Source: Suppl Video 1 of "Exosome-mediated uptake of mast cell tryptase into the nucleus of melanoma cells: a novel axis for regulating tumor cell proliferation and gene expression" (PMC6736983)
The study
The authors culture mouse bone marrow-derived mast cells together with B16F10 mouse melanoma cells, and separately treat human melanoma cell lines with the mast cell protease tryptase, to test whether and how mast cells affect melanoma cells.

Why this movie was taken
It belongs to the microscopy of the mouse co-culture, used to look at how the two cell types behave when together. It is a single-panel, greyscale, transmitted-light-type time-lapse with no fluorescent marker and no printed clock or scale bar. The cells are most likely wild-type mast cells with B16F10 cells; the caption does not state genotype, cell ratio, frame interval or total duration. Other co-cultures in the paper used 1:1 to 1:8 melanoma to mast cells for 48 h. The paper says the two types can be told apart by shape, but does not label them in this movie.

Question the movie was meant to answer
How do mast cells and melanoma cells move and position themselves relative to each other over time in co-culture?

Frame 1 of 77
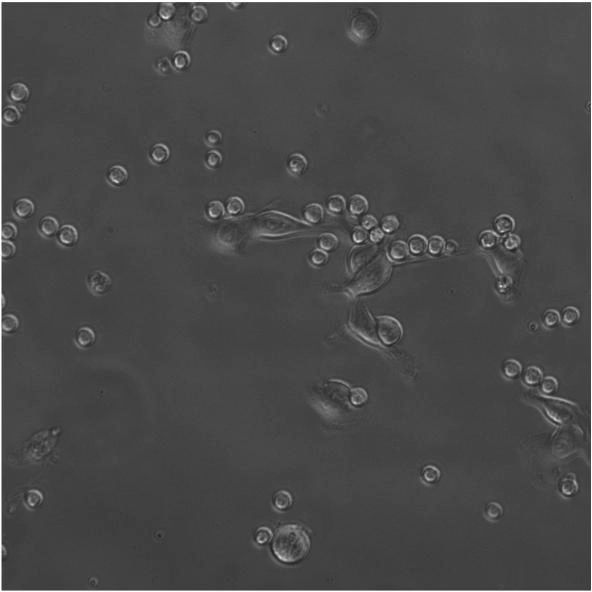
Two cell types that live very differently share this dish. The small, round, refractile cells are most probably mast cells, which grow in suspension, grip plastic weakly and store proteases such as tryptase with heparin in secretory granules. The larger, flattened or spindle-shaped cells fit B16F10 melanoma, which anchors through integrin adhesions and crawls by extending actin-driven protrusions. In other work, mast cells migrate toward tumour-derived signals such as stem cell factor and can release mediators by degranulation or more gradual secretion. The movie asks whether the mast cells seek out the melanoma cells, stay with them, or meet them only by chance.

Contact is already established when filming starts. Mast cells line up along a long, thin melanoma process, cluster over the central melanoma group and sit at the tips and edges of other spread cells, while many others remain free. One frame cannot separate attraction from random settling followed by sticking. The melanoma cells look intact and mostly well spread, so contact has not caused obvious widespread detachment. A large rounded cell near the bottom, touched by one mast cell, may be a melanoma cell rounding for mitosis, though a loosely attached or stressed cell is also possible. Granule release cannot be judged in transmitted light at this scale.

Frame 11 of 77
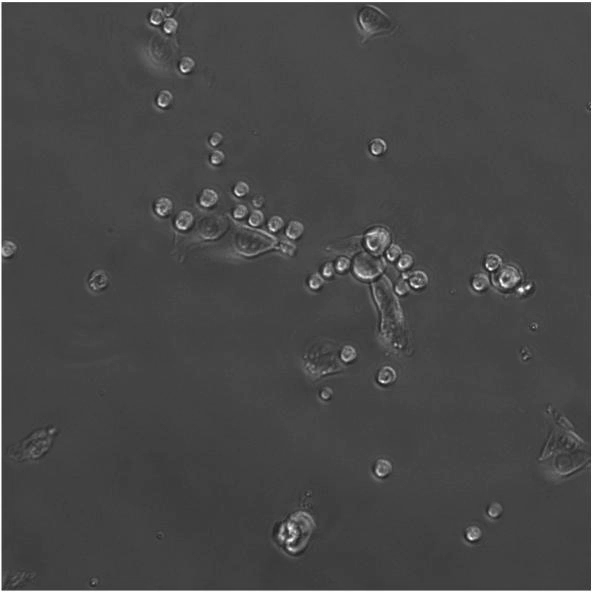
Mast cells in contact with melanoma are being held while free ones come and go. Many unattached mast cells change place between frames and most have left the field, probably carried by fluid or rolling on weak adhesions, whereas a row persists along the left melanoma pair and others remain around the central group. This favours adhesive retention, without proving chemotaxis. Contact can also break: the mast cells at the tip of the right-hand melanoma pair left early, and that pair stays spread.

The melanoma cells are meanwhile dividing under this contact. Three of them each become two bodies within one frame step: the large bottom sphere and the pear-shaped central cell in frame 4, and the right-hand cell of the bridge in frame 5, one step after it withdraws its long process and rounds into a sphere. Mitotic rounding followed by cytokinesis explains this better than injury, although mast cells partly hide the central case. The bottom daughters do not spread but stay pressed together as a compact, refractile mass, apparently with their mast cell on top. By frame 11 another central cell is a smooth sphere, perhaps entering mitosis, and the left pair's connecting process has retracted, which actomyosin tension with loss of adhesion would explain.

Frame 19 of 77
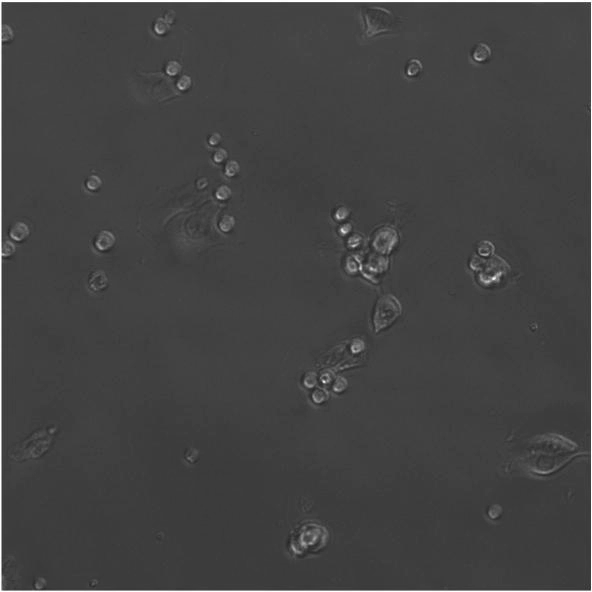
Mast cell contact now looks reversible and partly mast cell to mast cell. The row along the left melanoma pair breaks up, leaving a few cells in a loose string, so I overstated adhesive retention. A clump of about four mast cells leaves the right flank of the central group, passes alongside the migrating melanoma cell and ends against the next spread cell. Homotypic adhesion probably holds the clump together; whether it crawls or is carried is unclear.

The melanoma cells keep dividing and moving. The smooth central sphere becomes two smaller apposed bodies in a single step at frame 14, probably cytokinesis after mitotic rounding. The elongated central cell pulls away on thinning tethers, briefly bridges to its lower neighbour, then its links disappear, as expected when rear adhesions release under actomyosin tension. The left pair flattens again, and the mostly mast-free cells at the right edge also reshape, so melanoma shape changes do not require mast cell contact. The bottom mass has not respread; in frame 16 it resolves into two larger lobes and one mast cell-sized body, as two unspread daughters with an attached mast cell would look.

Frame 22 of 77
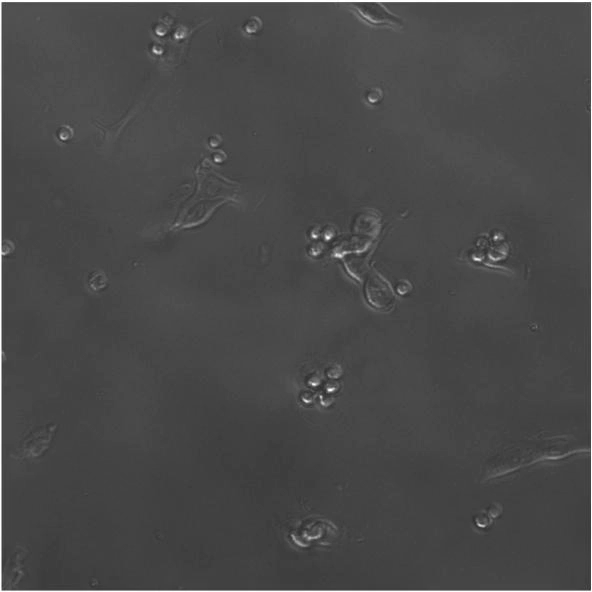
Melanoma crawling now looks like one way mast cells get moved and gathered. The upper-left melanoma cell polarises into a spindle and shifts toward the mast cells above it, leaving a long rear process behind. Its two attached mast cells move with it and join that group. Towing through adhesions would explain this without chemotaxis, although mast cells crawling alongside remains possible.

Contact stays selective and reversible. Five mast cells gather into one tight cluster over the lower melanoma cell. Its thin curved margin can still be traced around them in frames 20 and 21, so it has probably spread flat; it is lost from view in frame 22, when focus and contrast are poor. The left pair, by contrast, loses most of its row while extending sharp protrusions, so it remains active.

The central cell's separation was only temporary: its pointed end switches from facing away to facing the group, and a narrow bridge becomes a broader connection, probably through renewed protrusion and adhesion. The bottom mass now shows a flatter, angular margin, so at least one of its daughters is probably starting to respread, which argues against death.

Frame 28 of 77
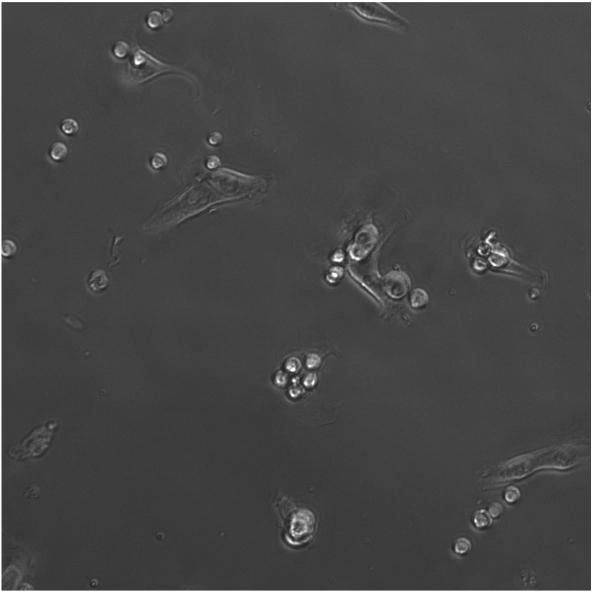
Melanoma crawling is carrying attached mast cells. The upper-left melanoma cell pulls in its long rear process, rounds its margin, then repolarises with a broad front and a new trailing tail on the other side. Two mast cells stay with its front while two others are left behind, which fits towing by adhesion better than independent crawling.

The five clustered mast cells also shift together and loosen into a ring, while thin melanoma margins become visible around them. The melanoma cell beneath is therefore probably alive and thinly spread, making death less likely.

Centrally, the lower cell draws closer to the group and extends a ruffled lamella. One mast cell leaves its flank; later another arrives from the side within about two frames. Such a short approach could be chemotaxis, but drift and capture remain possible. Newcomers also extend the mast cell string near the right-hand melanoma.

The bottom cell's respreading did not last: it is compact again, with only a thin protrusion, so its fate remains open.

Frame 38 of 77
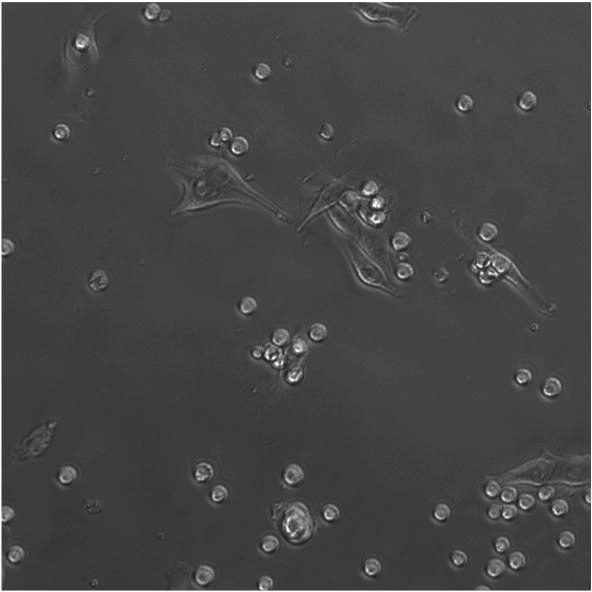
Free mast cells are streaming back into the lower field, and many gather beside the right-hand melanoma pair, where a short string becomes a crowd of more than a dozen. Several line its lower margin, which fits local attraction or capture. Others arrive over bare surface, though, so drift or settling probably delivers at least some of them, and chemotaxis remains unproven.

In the central group, the mast cells on the left flank cross over the melanoma cells to the opposite side within about five frames, then stay there. They may crawl across the melanoma surface or be carried as it reshapes. Beneath them, the rounded melanoma cells re-elongate into overlapping spindles, so sustained contact does not prevent spreading. The left pair also sends a long process toward this group.

The upper-left melanoma cell retracts its tail and repolarises; one mast cell stays on it while its companion is lost, so towing depends on reversible adhesion. The bottom cell remains compact, its fate unresolved.

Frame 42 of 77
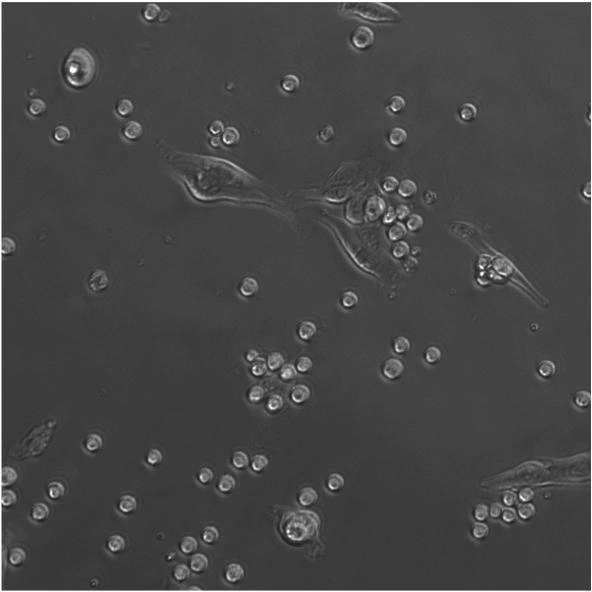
Mast cells now look as though they are delivered by shared drift and then captured by adhesion. Free cells in the upper and lower field cross bare surface in the same direction at similar speed, in several cases passing melanoma cells without slowing. One pair drifting this way reaches the ring around the lower melanoma cell, stops within about a frame and stays. Flow plus capture explains this more simply than chemotaxis, although short-range attraction could still help. The crowd beside the right-hand pair also thins to about eight as outer cells leave, so its earlier build-up was weak evidence for attraction.

More mast cells collect on the central group's flank, while its lower melanoma cell broadens, so crowding does not stop spreading. The upper-left melanoma cell shortens into a spindle, then rounds up within four frames, keeping its mast cell. Mitotic rounding is plausible, but adhesion loss or injury is possible; respreading or division would help decide. The bottom cell stays compact, with thin protrusions.

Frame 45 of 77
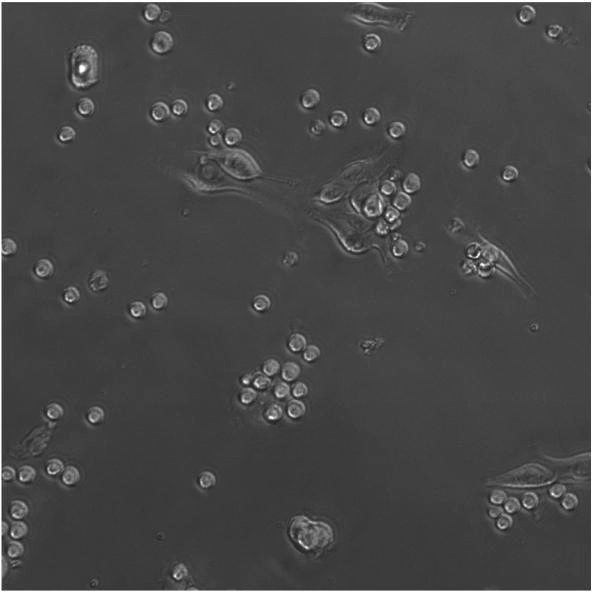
Drift and capture are feeding the mast cell ring over the lower melanoma cell. Free mast cells keep crossing the field in a shared direction. Of several that reach the ring, some stop beside a thin melanoma process within about a frame, while others continue past. The ring grows to about eleven cells, including a pair at its edge. Selective adhesion explains this more readily than guided approach.

The upper-left rounded melanoma cell elongates into a capsule with a knobbly pole. Polar blebbing during anaphase elongation would look like this, which modestly favours mitosis, but no cleavage furrow is visible and injury-related blebbing remains possible. The bottom mass loses its thin protrusions and becomes two-lobed, so its two daughters may be sliding apart, though an overlying mast cell or blebbing could also do this.

In the left pair, one cell lifts off as a lens-shaped body beside its flatter neighbour. This could be early rounding for mitosis or overlapping cells sliding apart; only later shape can tell. The central group's lower cell pulls in its tip while mast cells stay on its flank.

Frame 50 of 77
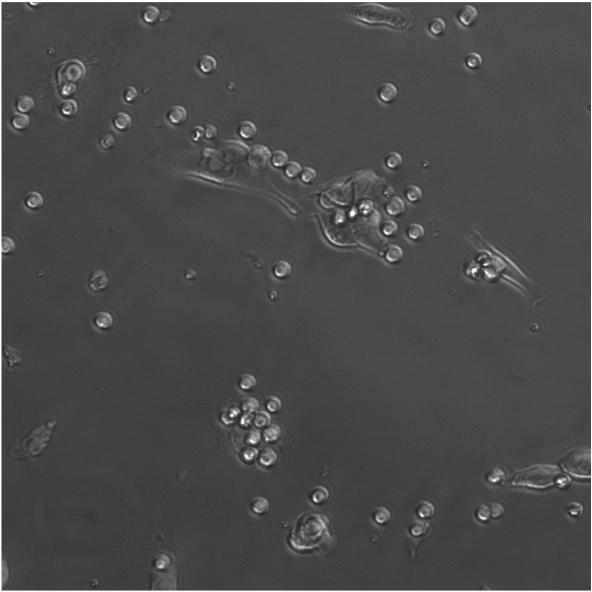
Melanoma cells are completing mitosis while mast cells touch them. The upper-left capsule pinches into two lobes within a frame, and the lobes then flatten apart; this is cytokinesis followed by respreading, so its rounding and polar blebs were not injury. One mast cell stays beside the furrow and persists near the products. In the left pair, the lens-shaped body rounds, narrows at its middle and separates into two bodies by frame 49, so it was a cell entering mitosis. Mast cell contact evidently does not block division.

In the central group, bright mast cells move onto the lower melanoma cell as it compacts and are still there when it broadens again.

The lower mast cell ring shifts as a unit, fitting towing by the melanoma beneath, while the crowd beside the right-hand pair mostly disperses. Both changes, and the pair's reshaping, fall mainly in the last frame step, so a longer recording gap could exaggerate their speed. The bottom mass stays compact, without a further clear division.

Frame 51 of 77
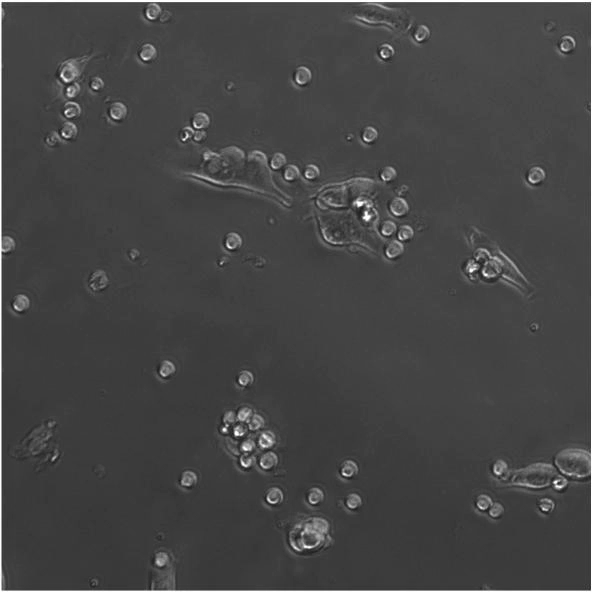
Newly divided melanoma cells are respreading while drift continues to deliver mast cells to them. In the left pair, the rounded body next to the mast cell row flattens into a tapered dome, divided from its neighbour by a clear cleft. This fits a daughter rebuilding its adhesions after mitosis and strengthens the division reading. At the upper-left division site, a cell sends a thin, fibrous protrusion away from its mast cells.

Most free mast cells shift leftward by a similar distance, and so do bits of debris, which cannot crawl, so flow is the main carrier. Two mast cells apparently carried this way end in a short string below the upper-left cell, and another stops against a mast cell pair above the left melanoma cells. Mast cell to mast cell adhesion probably extends these groups.

In the central group, the bright mast cells gather near the border between two well-spread melanoma cells. The right-edge melanoma cell becomes a smoother oval, perhaps early rounding. The bottom cell remains compact and lobed.

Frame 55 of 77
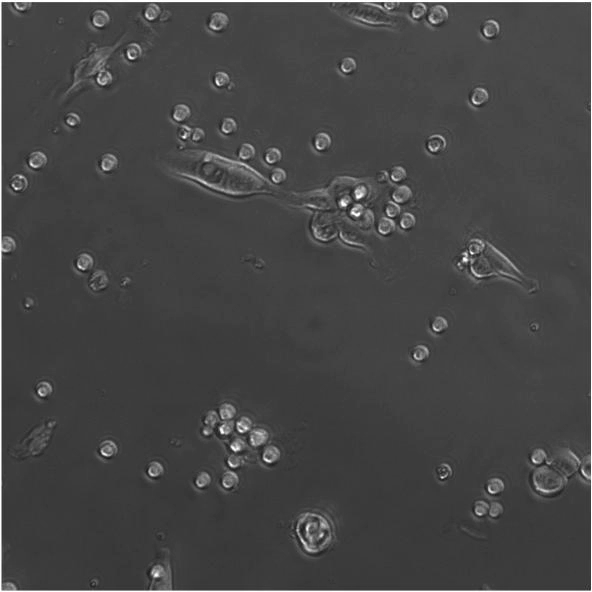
Melanoma cells keep finishing division and respreading under continued mast cell contact. The right-edge oval cell splits into two apposed bodies within one frame step, probably cytokinesis, supporting the early rounding suspected before. Its tapered neighbour then retracts and rounds by frame 54, perhaps entering mitosis, although simple detachment is possible. The left pair's domes flatten by frame 52 into one smooth spindle outline, so its daughters are either closely overlapped or one has moved out of view. Its tapered process then bridges to the central group. The upper-left cell also flattens into a fibrous spindle, keeping one mast cell.

Mast cell groups exchange members. Most of the string below the upper-left cell drifts away by frame 52, so I overstated mast cell to mast cell adhesion there. The ring persists despite turnover, and mast cells remain on the central group while its lower cell becomes lobed, so retention is stronger at melanoma contacts.

The bottom cell becomes a single rounded body, suggesting an overlying mast cell left or a lobe was withdrawn; its fate stays open.

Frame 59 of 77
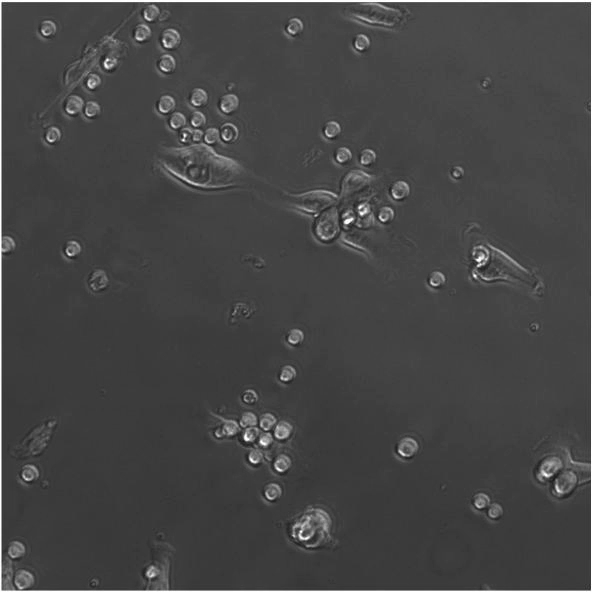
Drifting mast cells are piling up against the left melanoma cell. They slide along its upper margin, form a row of six by frame 57 beside a persistent mast cell pair, then pack into about nine. Debris again travels in the same direction, so flow plus capture remains the simplest explanation. The outer mast cells do not touch the melanoma cell, so mast cell to mast cell contact probably helps hold them.

The melanoma cell shortens, its bridge to the central group thins, and a broad lobe rises beneath the pile. This looks like retraction and repolarisation; whether mast cells prompt it is unknown. The lower ring shifts against the drift while a thin melanoma process appears beside it, strengthening the case for towing.

At the lower right, the rounded cell becomes lobed in frame 58 and two apposed bodies in frame 59, probably cytokinesis, which favours mitosis over simple detachment. Upper-left, the spindle lengthens at both ends among more mast cells. The bottom cell becomes lobed again, so its fate stays open.

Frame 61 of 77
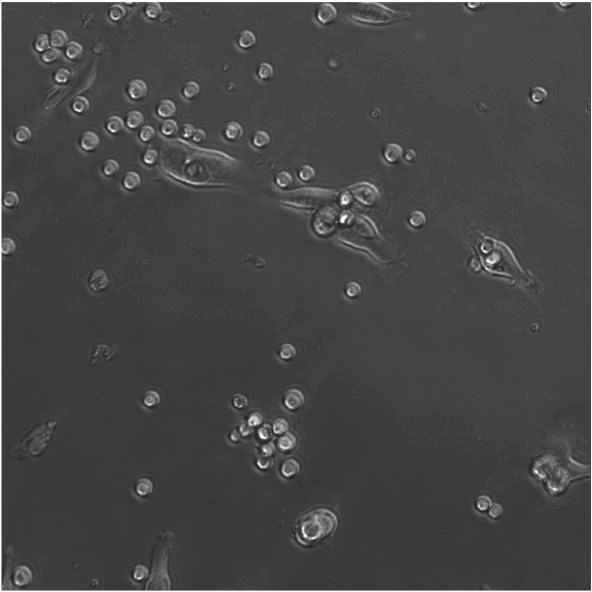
Flow is now peeling loosely held mast cells off the left melanoma cell while a few remain. The pile packs along the upper margin in frame 60, then spreads around the cell's trailing end by frame 61, as debris moves the same way. The small, bright pair stays put, but it has kept close to this place since filming began, when the melanoma margin lay well below it. Anchorage to the dish therefore explains it at least as well as melanoma contact, and it may act as a fixed point against which drifting cells catch. The lobe beneath the pile flattens, so I overread it as repolarisation toward the mast cells; the bridge to the central group fades.

Elsewhere, melanoma cells reshape without detaching. The upper-left spindle shortens abruptly as four mast cells cluster near its end. In the central group, one cell becomes lens-shaped and its lower neighbour spreads, with bright mast cells still between them. The lower-right daughters turn lobed, perhaps through blebbing during early respreading, though injury is possible.

The bottom mass becomes a smooth oval with a round, roughly mast cell-sized body inside its outline: an overlying mast cell, an overlapping sister cell, a vacuole or an engulfed cell are all possible.

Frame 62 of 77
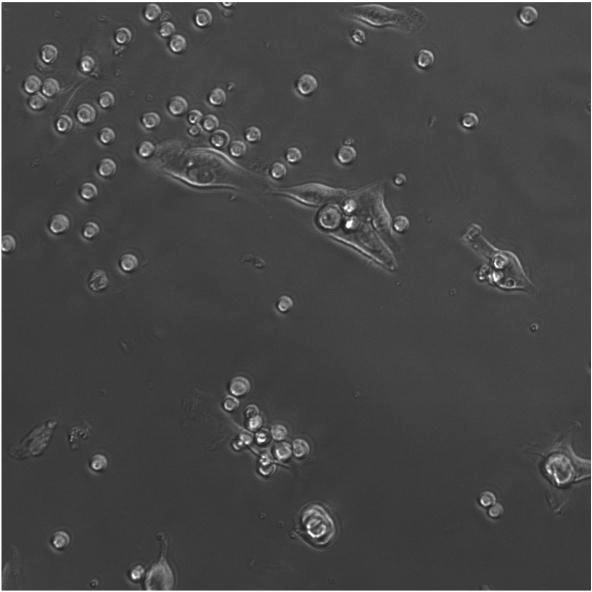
Flow keeps replacing the mast cells around the left melanoma cell, while the melanoma cells reshape by spreading. Most mast cells at its trailing end are swept away, as others line its upper margin; a loose debris clump moves roughly the same way. The small, bright mast cell pair barely shifts and now sits clear of the visible margin, again fitting attachment to the dish rather than to the melanoma cell, though an unseen thin lamella is possible. The melanoma cell's rear flattens and its process again reaches toward the central group.

There, the lens-shaped and lower cells spread into taut, angular sheets with bright mast cells still between them, while the right-hand melanoma cell extends a blunt protrusion and keeps its mast cells. Contact therefore still permits actin-driven spreading. A straight melanoma process also reappears among the lower ring's mast cells.

The lower-right daughters now look like one compact mass with fine fibres, probably through overlap, though fusion or injury remains possible. The bottom mass keeps its internal body, so neither engulfment nor overlap is settled.

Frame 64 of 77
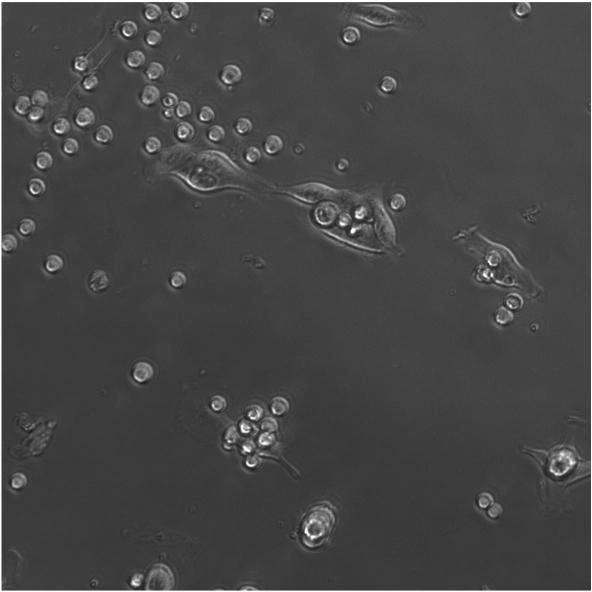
Some mast cells resist flow that carries away their neighbours, but different attachments give way at different times. The small, bright pair above the left melanoma cell, almost fixed until now, shifts with the row by nearly two cell diameters in frame 63 and then slows among the other mast cells, so its anchorage was not permanent. A mast cell at that melanoma cell's rear instead stays and shifts slightly with the retracting margin, against the flow, as melanoma adhesion would predict. Drift also brings a mast cell pair into the field; by frame 64 they lie just below the tail of the right-hand melanoma cell, close to it but without clear contact.

The melanoma cells keep remodelling. The right-hand cell broadens as its blunt tip frays. In the central group, the lower cell withdraws its pointed end, and a third bright mast cell appears beside the original two, perhaps previously hidden.

A longer melanoma process extends from the lower ring, and spikes radiate from the lower-right mass; these may be new protrusions or retraction fibres. The bottom mass keeps its internal body.

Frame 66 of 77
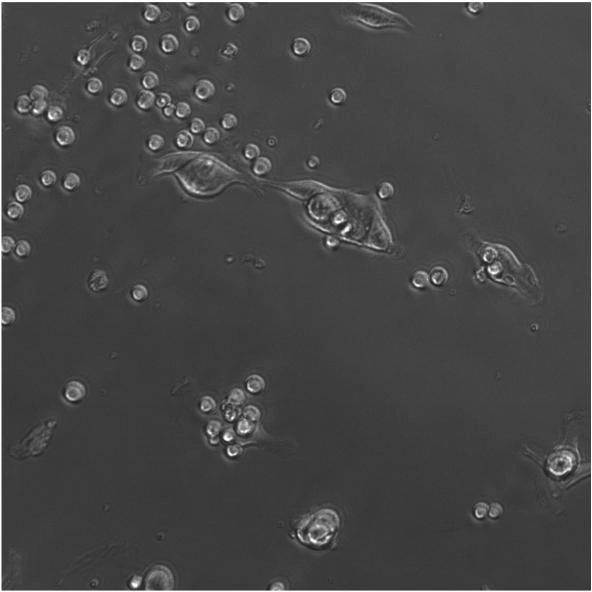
Contact with melanoma does not guarantee capture: the mast cell pair at the right-hand melanoma tail slides along its underside in frame 65 and is clear of it by frame 66. Two mast cells on the same melanoma cell stay as its frayed tip retracts. Two others settle beside the left melanoma cell's bridge and hardly shift with the drift. Adhesion therefore seems to vary between contacts, though a pair on bare surface at the lower right also stays, merely rotating, so immobility alone does not prove melanoma binding.

In the left melanoma cell, a lens-shaped body now overlaps a flatter sheet, suggesting two closely overlapped daughters. In the central group, a mast cell appears at the lower margin, probably one crossing from above.

The lower ring moves slightly up as well as left, far less than nearby free cells, while its straight melanoma process flattens into a faint fan; towing remains plausible. The bottom mass broadens, keeping its internal body.

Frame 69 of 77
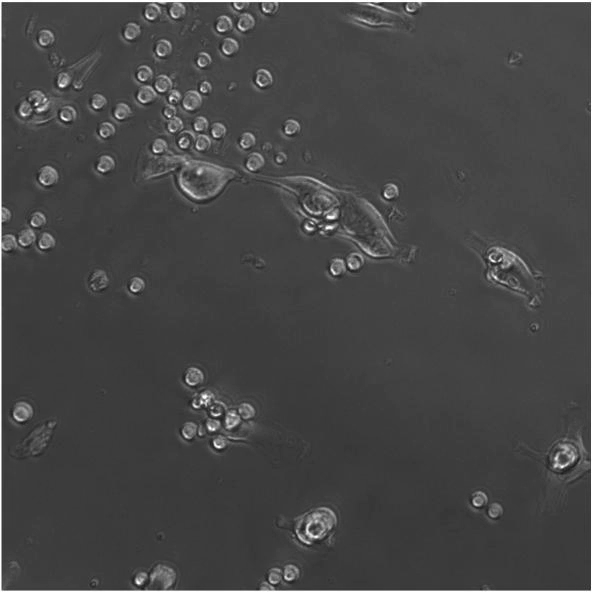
A row of mast cells is now staying put along the left melanoma cell's upper margin while free neighbours drift left and downward. A chain above it hardly moves either, including cells that do not visibly touch melanoma, so mast cell to mast cell adhesion probably helps, although calmer fluid there would look similar. The pair that left the right-hand melanoma tail reaches the central group's underside and slows, but free cells slow in the same last step, so this is not yet capture.

The left melanoma's lens-shaped body rounds into a teardrop behind a sharper cleft, and the flatter cell spreads into a fan, strengthening the two-cell reading. In the central group, the right-hand sheet narrows into a smooth spindle. The mast cell at the lower margin moves along it against no obvious barrier, by crawling or by being carried.

The lower ring shifts left while a faint, broad melanoma sheet trails behind, again fitting towing; one mast cell slides past its top, so membership stays loose. The bottom cell keeps its internal body.

